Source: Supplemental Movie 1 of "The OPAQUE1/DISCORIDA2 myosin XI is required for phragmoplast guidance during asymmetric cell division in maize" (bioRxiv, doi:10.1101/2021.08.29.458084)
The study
The authors compare o1 mutants with their wild-type siblings during the divisions that build stomata in developing maize leaves. In these divisions a subsidiary mother cell (SMC), lying beside a guard mother cell (GMC), divides asymmetrically into a subsidiary cell next to the GMC and a pavement cell.

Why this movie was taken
It is the wild-type example, for comparison with o1 mutant cells. A living SMC in leaf 5 or 6 of a 12 to 14 day-old seedling expresses CFP-TUBULIN, which labels microtubules (shown in grey, brighter where there is more labelled tubulin). Single panel, spinning-disk confocal, 60x water immersion lens. Each frame is a projection of 3 optical planes; frames are 6 min apart and the file has 21 frames. Playback is 5 frames per second. No clock or scale bar is visible in the two frames checked, and the scale is not stated for this movie.

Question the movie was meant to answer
How does the microtubule signal in the SMC change over time, and where does the new cell boundary lie relative to the microtubule signal seen at the start?

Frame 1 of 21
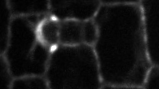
The subsidiary mother cell (SMC) is poised in late G2 or prophase, with its nucleus polarised against the guard mother cell (GMC) and its future division site already marked. In grass leaves, a GMC induces each lateral neighbour to divide asymmetrically, giving a small subsidiary cell that will help move the stomatal pore and a larger pavement cell. The neighbour on the GMC's other flank has apparently finished: a small cell with a curved boundary already sits there.

In the undivided SMC, CFP-TUBULIN is concentrated in two intense cortical spots flanking the GMC contact. These are most likely a preprophase band cut in cross-section, since the thin projection would catch a cortical ring only at its two edges. The round, tubulin-poor region between them is the nucleus, capped on the side away from the GMC by dense perinuclear microtubules, probably an early stage of spindle building. Fainter strands run from it into the vacuolated cytoplasm and may help anchor it.

In plant cells generally, the band disassembles as the spindle forms, yet proteins left at the cortex keep the site marked, and a phragmoplast later builds the cell plate outward toward it. The movie tests whether this wild-type cell's new wall meets the cortex where these spots are now, the benchmark for o1 cells.

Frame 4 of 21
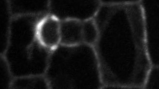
The SMC is moving through late prophase, shifting microtubules from the cortical band to the nuclear surface. Over these 18 minutes the two preprophase band spots hold fairly steady, then are clearly dimmer and smaller by the last time point, without leaving their positions beside the GMC. Meanwhile the perinuclear cap brightens and tightens, and tubulin now outlines the nucleus more completely, including its GMC-facing side, although the GMC's own cortex may add signal there. Bleaching would not dim the band while brightening the cap.

Band microtubules are probably depolymerising as mitotic kinase activity rises, freeing tubulin for nucleation and stabilisation around the nucleus, where the spindle will form. Direct transfer of tubulin cannot be seen here. The nuclear interior still excludes tubulin and no spindle has appeared, so the nuclear envelope is probably intact. Some cytoplasmic strands have faded, though one below the nucleus persists, and the nucleus stays against the GMC.

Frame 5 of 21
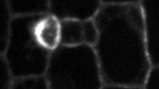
The SMC is losing its preprophase band and is at the brink of spindle assembly. Within 6 minutes both cortical spots fade further, their peaks falling by about a quarter, while the tubulin around the nucleus brightens until it almost matches them. The band therefore survives only as two weak thickenings on the nuclear outline, and since that outline now adds to their signal, the true loss is probably larger. Tubulin brightens sharply around the nucleus, in a thicker cap away from the GMC and now also along the GMC-facing side. The GMC's other edges have hardly changed, so most of that gain probably belongs to the SMC.

Strong labelling on both faces suggests two opposed microtubule arrays, a prospindle whose axis would point toward the GMC, although focused poles are not yet clear. In plant cells generally, spindle assembly starts at the nuclear envelope before the band is gone [PMC4410512], which fits this overlap. Tubulin signal within the formerly dark nucleus roughly doubles. The nuclear envelope may be starting to break down and admit tubulin, but signal from above or below in the projection could look similar. Cytoplasmic strands have almost vanished, consistent with mitotic reorganisation of the whole array, while the nucleus stays against the GMC.

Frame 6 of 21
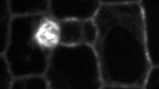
The SMC has entered prometaphase: its nuclear envelope has almost certainly broken down, and microtubules now fill the space where the chromosomes lie. Within 6 minutes the tubulin-poor nuclear interior is crossed by thick, bright bundles, with the most intense mass near its centre. This supports the earlier suggestion of impending breakdown, since overlying signal alone would hardly turn a hollow shell into a dense network so abruptly. The dark gaps between bundles are probably chromosomes being captured and moved, though DNA is unlabelled.

The perinuclear shell has collapsed into a shorter, more compact array as its microtubules reorganise inward. It tapers to a point away from the GMC, probably a forming pole, but stays broad on the GMC side, so the spindle is not yet clearly bipolar. No distinct preprophase band spots remain, only diffuse haze near their former positions. From here any memory of the division site must rest on something other than a dense microtubule band, while the array stays against the GMC.

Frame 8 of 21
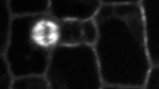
The SMC has built a bipolar spindle and reached late prometaphase or metaphase, with its axis pointing toward the GMC. Most of the change comes in the first 6 minutes, when the tangled bundles sort into two bright halves; over the next 6 the tubulin-poor cleft between them sharpens. That cleft lies roughly parallel to the GMC contact and is probably the aligned chromosomes, though DNA is unlabelled. The thick bundles on either side are probably kinetochore fibres, stabilised as chromosomes attach to both poles.

Both spindle ends are broad, as is usual in plant cells, which lack centrosomes. The point seen earlier away from the GMC has gone, so it was a transient focus and not a lasting pole.

One half still abuts the GMC side, so the future subsidiary nucleus should form there. The halves have not separated, and no dense cortical band has returned. The SMC may be waiting for the spindle checkpoint to be satisfied.

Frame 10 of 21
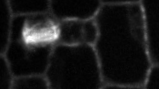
The SMC has passed from metaphase into late anaphase: the spindle has lengthened along its axis, and parallel microtubule bundles now run between its two ends. Six minutes earlier the SMC still had two spindle halves, with a wider, cleaner tubulin-poor cleft, either a fully aligned chromosome plate or the first hint of separation. The checkpoint was therefore probably satisfied around then, freeing sister chromatids to move apart, although DNA is unlabelled.

The GMC-side end hardly moves while the opposite end advances into the SMC, so elongation is one-sided. The near end may be tethered by cortical actin or simply blocked by the cell boundary. Antiparallel sliding probably contributes to the lengthening.

The bundles filling the former cleft are the interzonal array from which a phragmoplast normally develops. They show no plate-like midline gap yet, and their midpoint lies farther from the GMC than the metaphase cleft did. The uneven array, sparser along one flank, may reflect tilt through the thin projection.

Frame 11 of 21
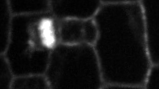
The SMC has begun cytokinesis, replacing its anaphase spindle with a phragmoplast. Within 6 minutes the long interzonal bundles shorten into a dense, short array lying across the old spindle axis, and tubulin almost disappears from both poles. Falling mitotic kinase activity probably lets pole-side microtubules depolymerise, while crosslinkers such as MAP65 and new nucleation favour the midzone. The array is already wider across the cell than the spindle was, and it looks like a filled disc seen edge-on, with no ring-like clearing yet. Vesicles are probably starting to form a cell plate in its midline, but saturation would hide any gap.

Tubulin-poor zones on either side are probably the re-forming daughter nuclei, with a faint polar remnant beyond the one away from the GMC. The phragmoplast sits nearer the GMC than the anaphase midpoint did, so the one-sided elongation did not displace the division plane outward. One slightly tilted end is already close to the SMC's side boundary, while the other appears to have farther to grow.

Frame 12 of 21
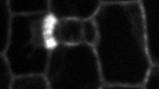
The SMC is expanding its phragmoplast and bending it around the future subsidiary nucleus, steering the edges toward the division site marked earlier. Within 6 minutes the flat, tilted disc becomes a longer arc, concave toward the GMC. The end that had farther to go makes most of the move, both outward and toward the GMC, which removes the tilt; the other end, already close to the side boundary, shifts only slightly. Both ends now lie at or very near the SMC cortex flanking the GMC contact, close to the former preprophase band spots, so dense band microtubules did not have to persist to hold that position. In other plant cells, retained cortical proteins such as TANGLED1, together with actin and myosin VIII, help guide the phragmoplast to the site [PMC10291019].

The array is narrower along the old spindle axis, and its middle has dimmed patchily while one end stays intense. Microtubules are probably depolymerising behind the leading edge where cell plate has formed, although no clear central gap exists yet. The distinct polar remnant has gone, leaving a weak, diffuse haze on the pavement-cell side.

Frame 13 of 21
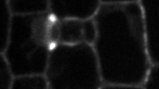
The SMC's phragmoplast has cleared from its centre and survives only at its edges, the last places in this plane where cell plate is still being built. Within 6 minutes the continuous arc becomes two compact, intense tubulin spots of similar size, most likely a ring-shaped phragmoplast cut in cross-section, joined by a faint curved band. Its outer ends barely advance, so they had indeed nearly reached the cortex, and most of the change is loss of microtubules behind them. There the plate has probably formed, and depolymerisation may free tubulin for the rim. The faint band could be residual microtubules or new ones near the plate, which is itself unlabelled.

The spots flank the GMC contact, close to where the preprophase band lay. On the GMC side, a tubulin-poor lens with a faint rim is probably the subsidiary nucleus, now almost enclosed. The diffuse tubulin on the pavement-cell side hardly changes, despite the large loss from the phragmoplast. It may be free subunits or unresolved microtubules around that nucleus, and no strands stand out from it yet.

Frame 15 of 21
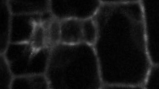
The SMC has dismantled its phragmoplast in this plane, so cytokinesis is probably finished or nearly so, and its pavement daughter is rebuilding a microtubule array from its nucleus. Both phragmoplast spots collapse to faint traces within 6 minutes while neighbouring outlines hold steady, so this is disassembly, not bleaching or focus loss. The edges had already been at or near the cortex for one or two time points, so disassembly did not follow first contact at once. In maize, the phragmoplast keeps growing after it meets the cortex [PMC10291019], and any part still expanding above or below this thin projection would be missed. Tubulin is at first diffuse on the pavement side and forms a weak rim around the subsidiary nucleus.

Over the next 6 minutes, the pavement nucleus stands out as a narrow, tubulin-poor body, bordered by bright tufts at both ends and strands radiating into the vacuolated cytoplasm, one reaching the far wall. In other plant cells, the nuclear envelope nucleates microtubules around division, starting before the plate has fused [PMC3212562]; here the strands may help position the nucleus. This favours a nascent array as the fate of the earlier pavement-side haze. The subsidiary cell shows no comparable tufts, and the new wall remains only a hazy boundary between the nuclei.

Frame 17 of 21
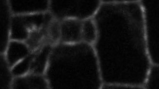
The pavement daughter is shifting microtubules from its nucleus to its cortex, re-establishing an interphase array. In the first 6 minutes the tufts extend into thick bundles that fan from the nuclear surface toward the side and far walls. Over the next 6 most of these thin, shorten or change course, while tubulin brightens along both end walls and in patches on the lateral walls. Neighbours share those walls, but the GMC's outline stays steady, so much of the gain is probably the pavement cell's own cortical array.

In other plant cells, microtubules nucleated at the nucleus after division help seed the cortex, where further nucleation takes over; this order fits, although individual filaments cannot be followed. The bundles probably run through cytoplasmic strands crossing the vacuole and may help position the nucleus, which now looks broader and sits slightly farther from the subsidiary cell.

The subsidiary cell still shows only diffuse tubulin and a weak rim, with no comparable radial array. No phragmoplast has reappeared, supporting completed cytokinesis.

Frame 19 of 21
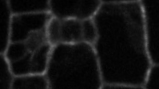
The pavement daughter has largely completed its shift from a nuclear to a cortical microtubule array, which now also lines the new division wall. In the first 6 minutes the tufts on one side of its nucleus vanish, while a bundle briefly links the nucleus to the corner beside the new subsidiary cell. Over the next 6 that bundle disappears, the remaining strands fade, and tubulin forms a nearly continuous outline along the cell's walls. The neighbours hold steady, so this is redistribution and not bleaching. Diffuse tubulin still surrounds the nucleus, probably in cytoplasm.

The hazy boundary between the daughters becomes a sharp arc enclosing the subsidiary cell, much like its counterpart across the GMC. Cortical microtubules probably now line one or both faces, although the two cannot be resolved. The arc's ends meet the old walls beside the GMC, close to the original preprophase band spots, so this wild-type cell placed its wall at the marked site.

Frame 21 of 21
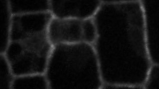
The pavement daughter has settled into an interphase-like state, with its microtubules mostly at the cortex and no prominent array around its nucleus. Over these 12 minutes its last distinct strands fade or break up. A short stub at the far wall outlasts most of them, then goes too. What remains inside is diffuse tubulin in the cytoplasm, probably soluble subunits plus unresolved filaments. The dark spaces change shape, one becoming a small, round pocket by the far wall; these are probably vacuole lobes being remodelled as cytoplasm redistributes.

The division wall's outline does not move and its ends still meet the old walls flanking the GMC, near the original preprophase band spots, so the wild-type placement holds. The thin projection tests this only at the two edges of the ring. Both of those junctions become brighter than before while the arc between them stays about level. In Arabidopsis, the edges of new crosswalls collect gamma-tubulin complexes and nucleate microtubules [PMC3212562], which might happen here too, though overlapping cortices could add signal.

The subsidiary cell has still shown no radial array like its sister's. Its boundary with the GMC, already weak, fades further while the matching boundary on the GMC's other flank stays constant. A general focus change is therefore unlikely; cortical microtubules may be thinning there, or the tissue may be tilting slightly.

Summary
A guard mother cell (GMC) polarises its neighbour, the subsidiary mother cell (SMC), which then divides asymmetrically. At 0 min the SMC holds its nucleus against the GMC, with a preprophase band, seen as two cortical spots, marking the division site. By 24 min the band has faded to weak remnants as tubulin builds around the nucleus. Microtubules fill the nuclear region at 30 min, probably after envelope breakdown. A bipolar spindle pointing at the GMC stands by 36–42 min and elongates in anaphase by 54 min.

At 60 min a phragmoplast replaces the spindle. It curves around the future subsidiary nucleus by 66 min, clears from its centre by 72 min and has collapsed in this plane by 78 min, so cytokinesis is probably complete or nearly so. The pavement daughter grows a radial array from its nucleus (84–96 min), then shifts tubulin to its cortex. By 108–120 min a sharp curved boundary encloses the subsidiary cell. Retained cortical proteins and actin, unlabelled here, probably carry the site's position through mitosis.

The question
The SMC's tubulin passes from cortical band to perinuclear array, spindle, expanding phragmoplast and finally interphase cortex. The new boundary's two visible ends meet the old walls flanking the GMC, very close to the starting band spots (compare frames 1 and 19–21). Between those ends it bows away from the GMC. The phragmoplast edges had already reached or nearly reached these sites in frames 12–13, long after the dense band had gone.

The movie answers clearly for the microtubule sequence and for this plane of this cell. It answers only partly for the whole wall: the thin projection samples the ring at two edges, the plate is unlabelled, and a single wild-type cell cannot show O1's role.

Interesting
1. The anaphase spindle lengthens mainly away from the GMC (frames 9–10), yet the phragmoplast forms nearer the GMC (frame 11), back close to the metaphase plane. The near pole may be tethered or blocked, with the midzone later recentred. Confidence is moderate, because tilt could contribute. Volumetric imaging every few seconds with a chromatin marker, with and without actin disruption, would test this.

2. The pavement daughter builds a conspicuous radial array, while the subsidiary cell never shows one (frames 15–21). The o1 cell of Supplemental Movie 3 shows a similar difference, and there pavement strands appear before the phragmoplast has gone. The sisters may differ in nuclear-surface nucleation, or the subsidiary cell may simply lack room for long strands. I am confident of the difference in this plane but unsure of its cause. Imaging full volumes with a gamma-tubulin or EB1 marker in many pairs would help.

3. The phragmoplast starts tilted, with one edge near the cortex, yet both edges collapse within the same 6 minutes (frames 13–14), after at least one time point at or near the cortex. In the o1 cell of Supplemental Movie 3 one edge fades before the other. The leading edge may pause, rim disassembly may be coordinated, or the ring may finish outside this plane. Confidence is low given the frame interval and the single wild-type cell. Faster volumetric imaging with plate and cortical-site markers, plus ablation of one edge, could distinguish these.

